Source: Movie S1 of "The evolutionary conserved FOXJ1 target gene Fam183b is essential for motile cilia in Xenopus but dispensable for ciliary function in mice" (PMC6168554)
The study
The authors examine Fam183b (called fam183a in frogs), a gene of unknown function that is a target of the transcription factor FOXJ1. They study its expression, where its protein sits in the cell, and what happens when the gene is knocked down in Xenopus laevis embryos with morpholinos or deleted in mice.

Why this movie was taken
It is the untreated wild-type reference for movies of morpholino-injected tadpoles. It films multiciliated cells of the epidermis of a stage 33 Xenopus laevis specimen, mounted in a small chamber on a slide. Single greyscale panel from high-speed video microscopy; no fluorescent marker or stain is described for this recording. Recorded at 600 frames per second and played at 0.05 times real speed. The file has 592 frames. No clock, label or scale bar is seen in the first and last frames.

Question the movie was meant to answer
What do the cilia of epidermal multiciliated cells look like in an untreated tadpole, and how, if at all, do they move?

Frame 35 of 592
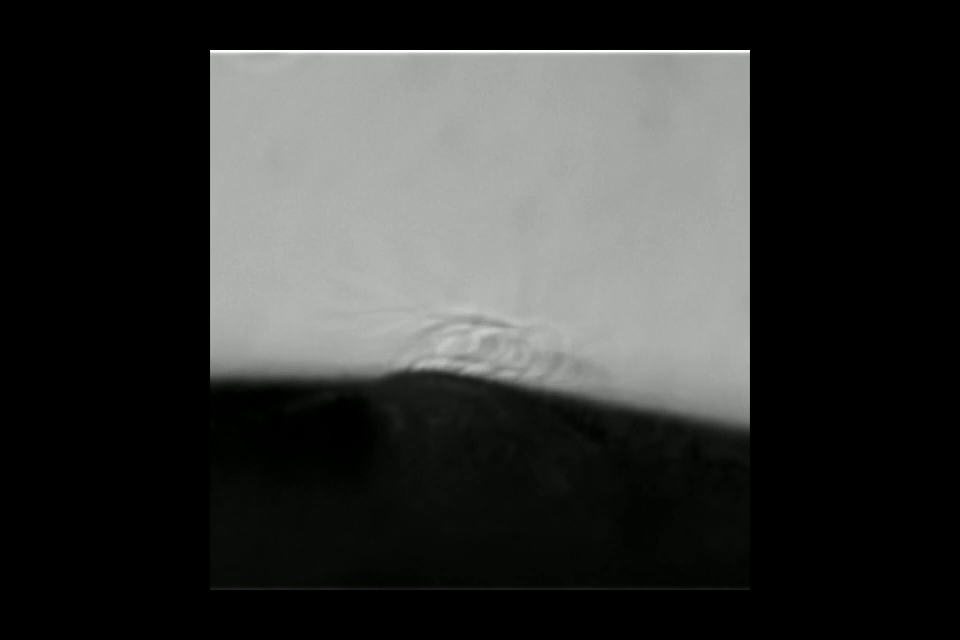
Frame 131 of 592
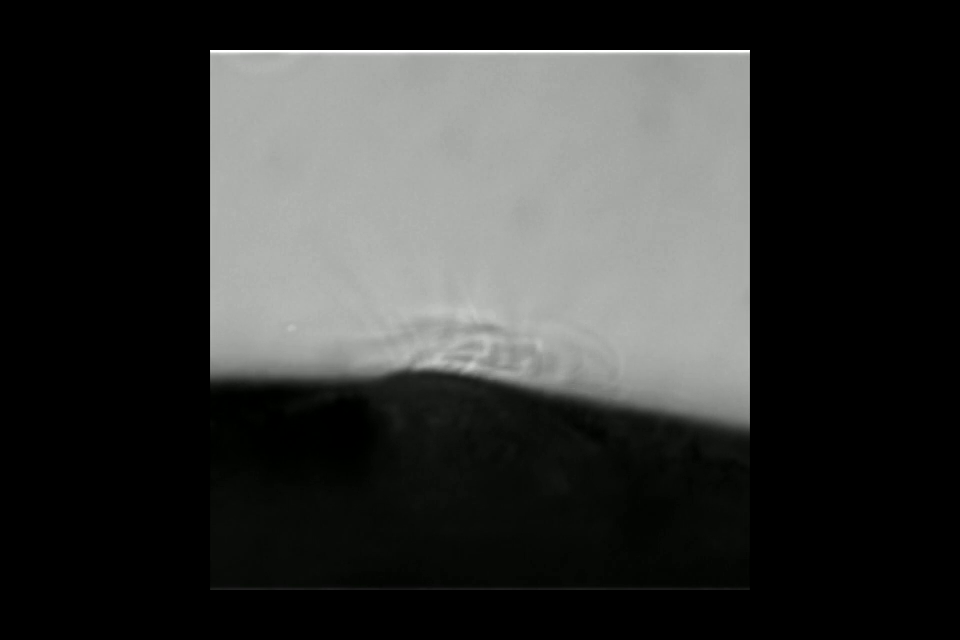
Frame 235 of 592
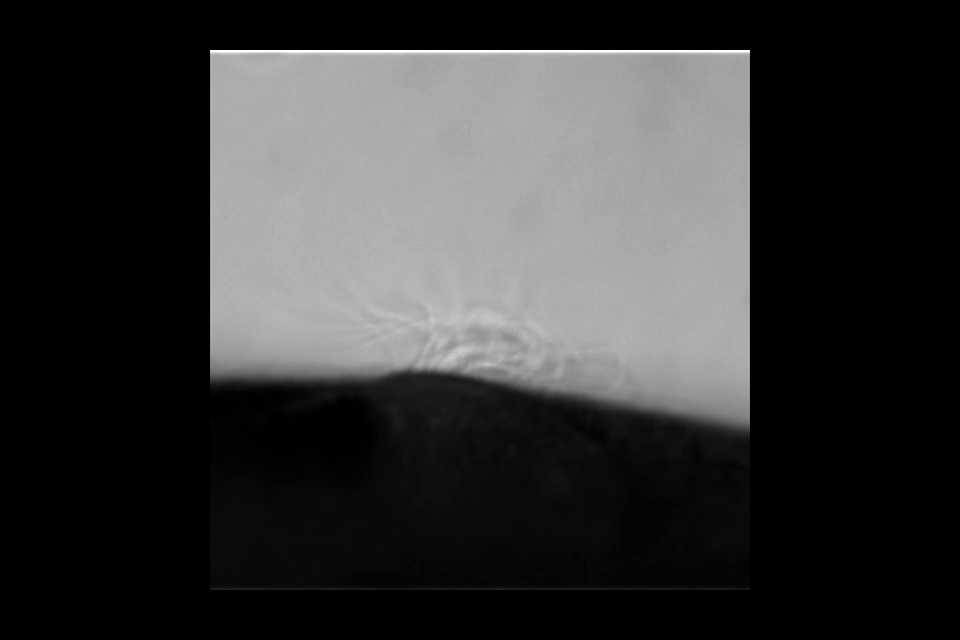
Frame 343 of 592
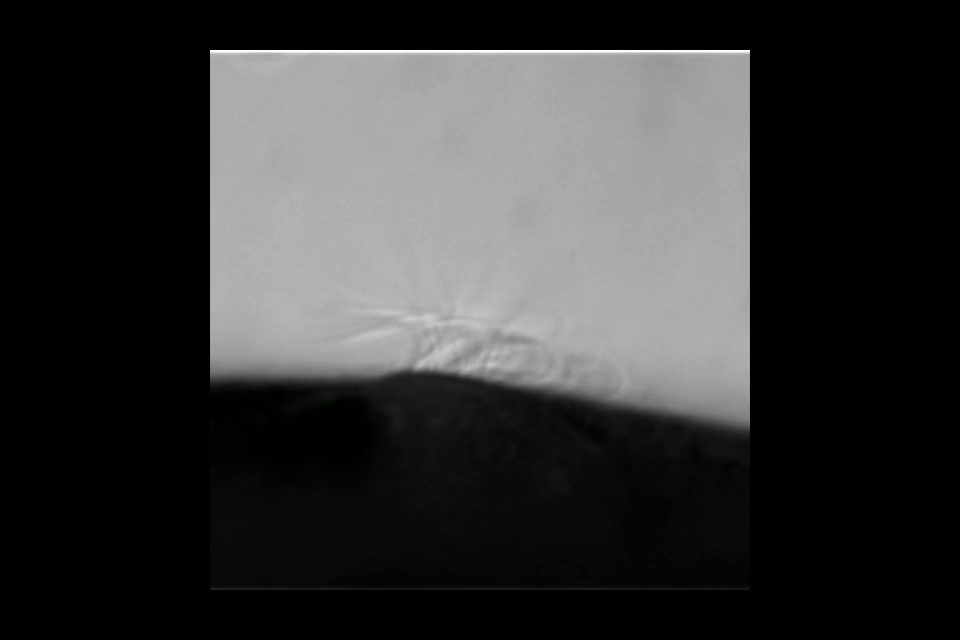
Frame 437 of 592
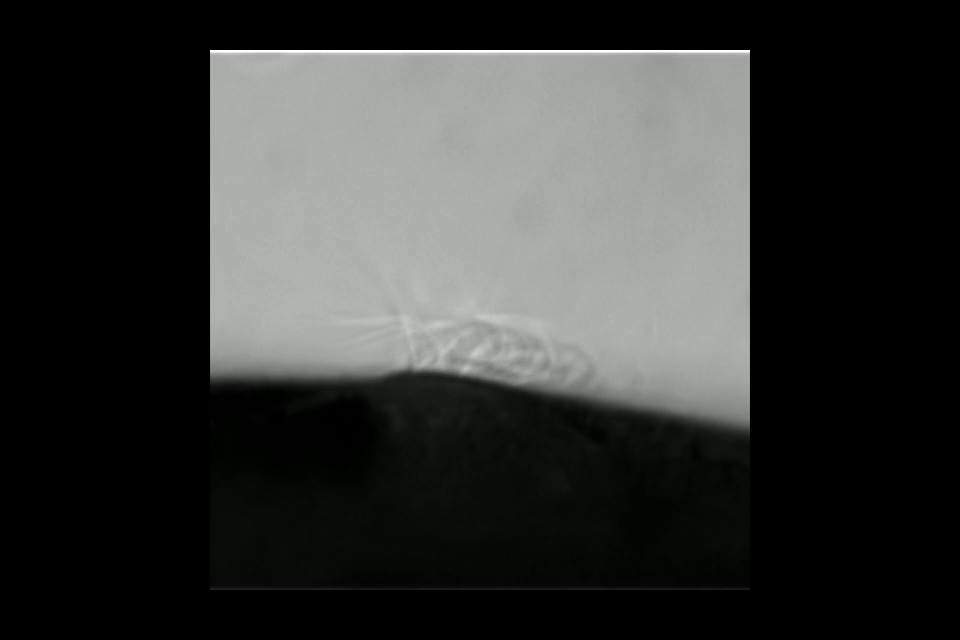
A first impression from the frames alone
Possible half-cycle phase slip of the whole tuft. The contact sheets sample about every 17 frames, close to half the beat reported in the notes, so they act like a strobe. In frames 34, 68, 102, 135, 169 and 203 the cilia form mainly a compact arch, while frames 51, 85, 119, 152, 186 and 220 show more upright bases at the dome's downstream edge and an extended bundle. From about frame 287 this order appears swapped: 287, 321, 355, 388, 422, 456, 489, 523, 557 and 591 are the more compact forms, while 304, 338, 371, 405, 439, 506, 540 and 574 are the more extended ones. Frames 220-270 fit neither series well, with 235 showing splayed, crossing tips and 237, 253 and 270 all extended, and the kymograph's repeating arcs look disturbed near there. The tuft may have lost or gained about half a beat within two or three cycles and then held its new phase. Phase slips are known between the paired flagella of Chlamydomonas; a slip across the many cilia of one cell would suggest that a leading subgroup can change. A slow drift, because the true period differs slightly from the sampling interval, is the main alternative, and classing the forms by eye is subjective.

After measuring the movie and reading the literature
Strobed sampling mimicked a slip in ciliary beat
The cilia of this one frog skin cell did not jump together by half a beat; most of the apparent swap comes from comparing stills taken at almost, but not exactly, half-beat intervals, and a suspected loss of step between parts of the tuft was no larger than noise would give.

Tests that came out against a biological reading come first. The suspected loss of step between parts of the tuft is not beyond noise, and repetition cannot be tested: there is one wild-type cell, one second, one candidate event, and the other two movies show nearly immobile or twitching cilia.

Epidermal multiciliated cells push water along the tadpole's skin with a beating tuft. In widely spaced stills, the first reader saw the 'compact' and 'extended' forms swap order after mid-movie, and suggested that the whole tuft slipped by half a beat.

The frames are sound, with one near-duplicate at 512-513. The tuft beats at about 18 Hz. The swap is partly visible in numbers: tip texture at both ends differs between the listed forms, early and late, but the upper bundle does not follow the late labels.

The stills step about 16.9 frames, while half a beat is about 16.3. A perfectly regular clock sampled this way moves the same-parity stills by 0.29-0.32 cycle between the early and late groups. All measured departures from that clock add only 0.02-0.04. This value depends on the exact period, from 0.13 to 0.45 over 33.2 to 32.2 frames, so by-eye classing must supply the rest of a full swap.

Between frames 203 and 304 the combined phase of six regions changes by +0.11 cycle, within the range of other stretches. Across 174 random regions the median change is +0.04. A half-cycle slip put in artificially was recovered in 6 of 6 signals. One measurement disagrees: accumulated pixelwise frequency gives no drift and would be compatible with a slip. I think the changing pattern biases it, but that is inference.

The six chosen regions agree less at 210-300 (0.64 against 0.88 and 0.83). Yet dips this deep arise in 50% and 74% of two kinds of surrogate, and random regions do not show it. I withdraw it as a finding. What remains seen is that the spatial beat pattern late in the movie hardly matches the early one. Its cause, whether drifting phases or cilia at other depths, is untested.

The paper uses the movie as a normal reference and scores only motility classes. Recurrent phase defects in Volvox and flagellar slips in Chlamydomonas are the nearest known events; nothing new is demonstrated here. The headline is mainly a sampling artefact.

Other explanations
1. Whole-tuft half-cycle slip (about 4%). For: a check's accumulated-frequency measure and weakest one-cycle correlation near frame 220. Against: consensus change +0.11, mixed signs, random-region median +0.04.

2. Transient desynchronisation of the tuft at about 200-300 (about 10%). For: order parameter dip to 0.64, low image repeatability. Against: the dip is not beyond noise and does not hold for other region choices.

3. Slip of one subgroup (about 10%). For: hand-read turning points of the downstream (left) edge run up to about 16 frames ahead of a 33.3-frame grid at 213-402 and return by 584. Against: the edge can be a different cilium each time, best-fit step times scatter over 165-450, and left-edge motion shows -0.11.

4. Cilia at other depths or a neighbouring cell entering the silhouette (about 15%, can coexist). Overlapping, partly out-of-focus arcs are visible; one plane cannot exclude it.

5. Repeated or spliced frames (under 2%): only near-duplicate is outside the window.

6. Passing particles (under 5%): none seen touching the tuft in sampled stills 200-260.

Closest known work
PMC4528573 (passages opened), nearest: Volvox metachronal waves broken by recurrent phase defects, with one group slipping a full cycle and synchrony becoming partial. Same kind of event as proposed here. Differs: flagella on separate algal cells and recurrent defects.

PMC3973360 (passages opened): noise-triggered slips between the two flagella of one Chlamydomonas cell. Differs: individually tracked flagella, thousands of beats.

PMC9940908 (passages opened): zebrafish nose, local but not global synchrony; cilia of one cell beat at similar frequency.

Abstracts only: PMC7616080, PMC6097603.

Left as new: nothing demonstrated. Only an untested possibility of slow pattern turnover inside one vertebrate multiciliated cell.

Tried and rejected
1. My own earlier reading, transient desynchronisation at 200-300: withdrawn after surrogates (50% and 74% as deep) and random regions failed to support it. Limitation: the noise in these surrogates includes any real phase wander, so they are conservative.

2. Leading spatial mode of filtered intensity: linear, but unreliable because early and late patterns are dissimilar.

3. Accumulated pixelwise frequency: went against my reading; see best explanation.

4. Fixed templates from either half: each matches only its own half.

5. Motion direction over the whole tuft: opposing strokes cancel and give spurious phase jumps.

6. Apparent loss of 0.8 cycle at the right end: its mode explains only 33%, and the right-tip texture shows only a transient dip.

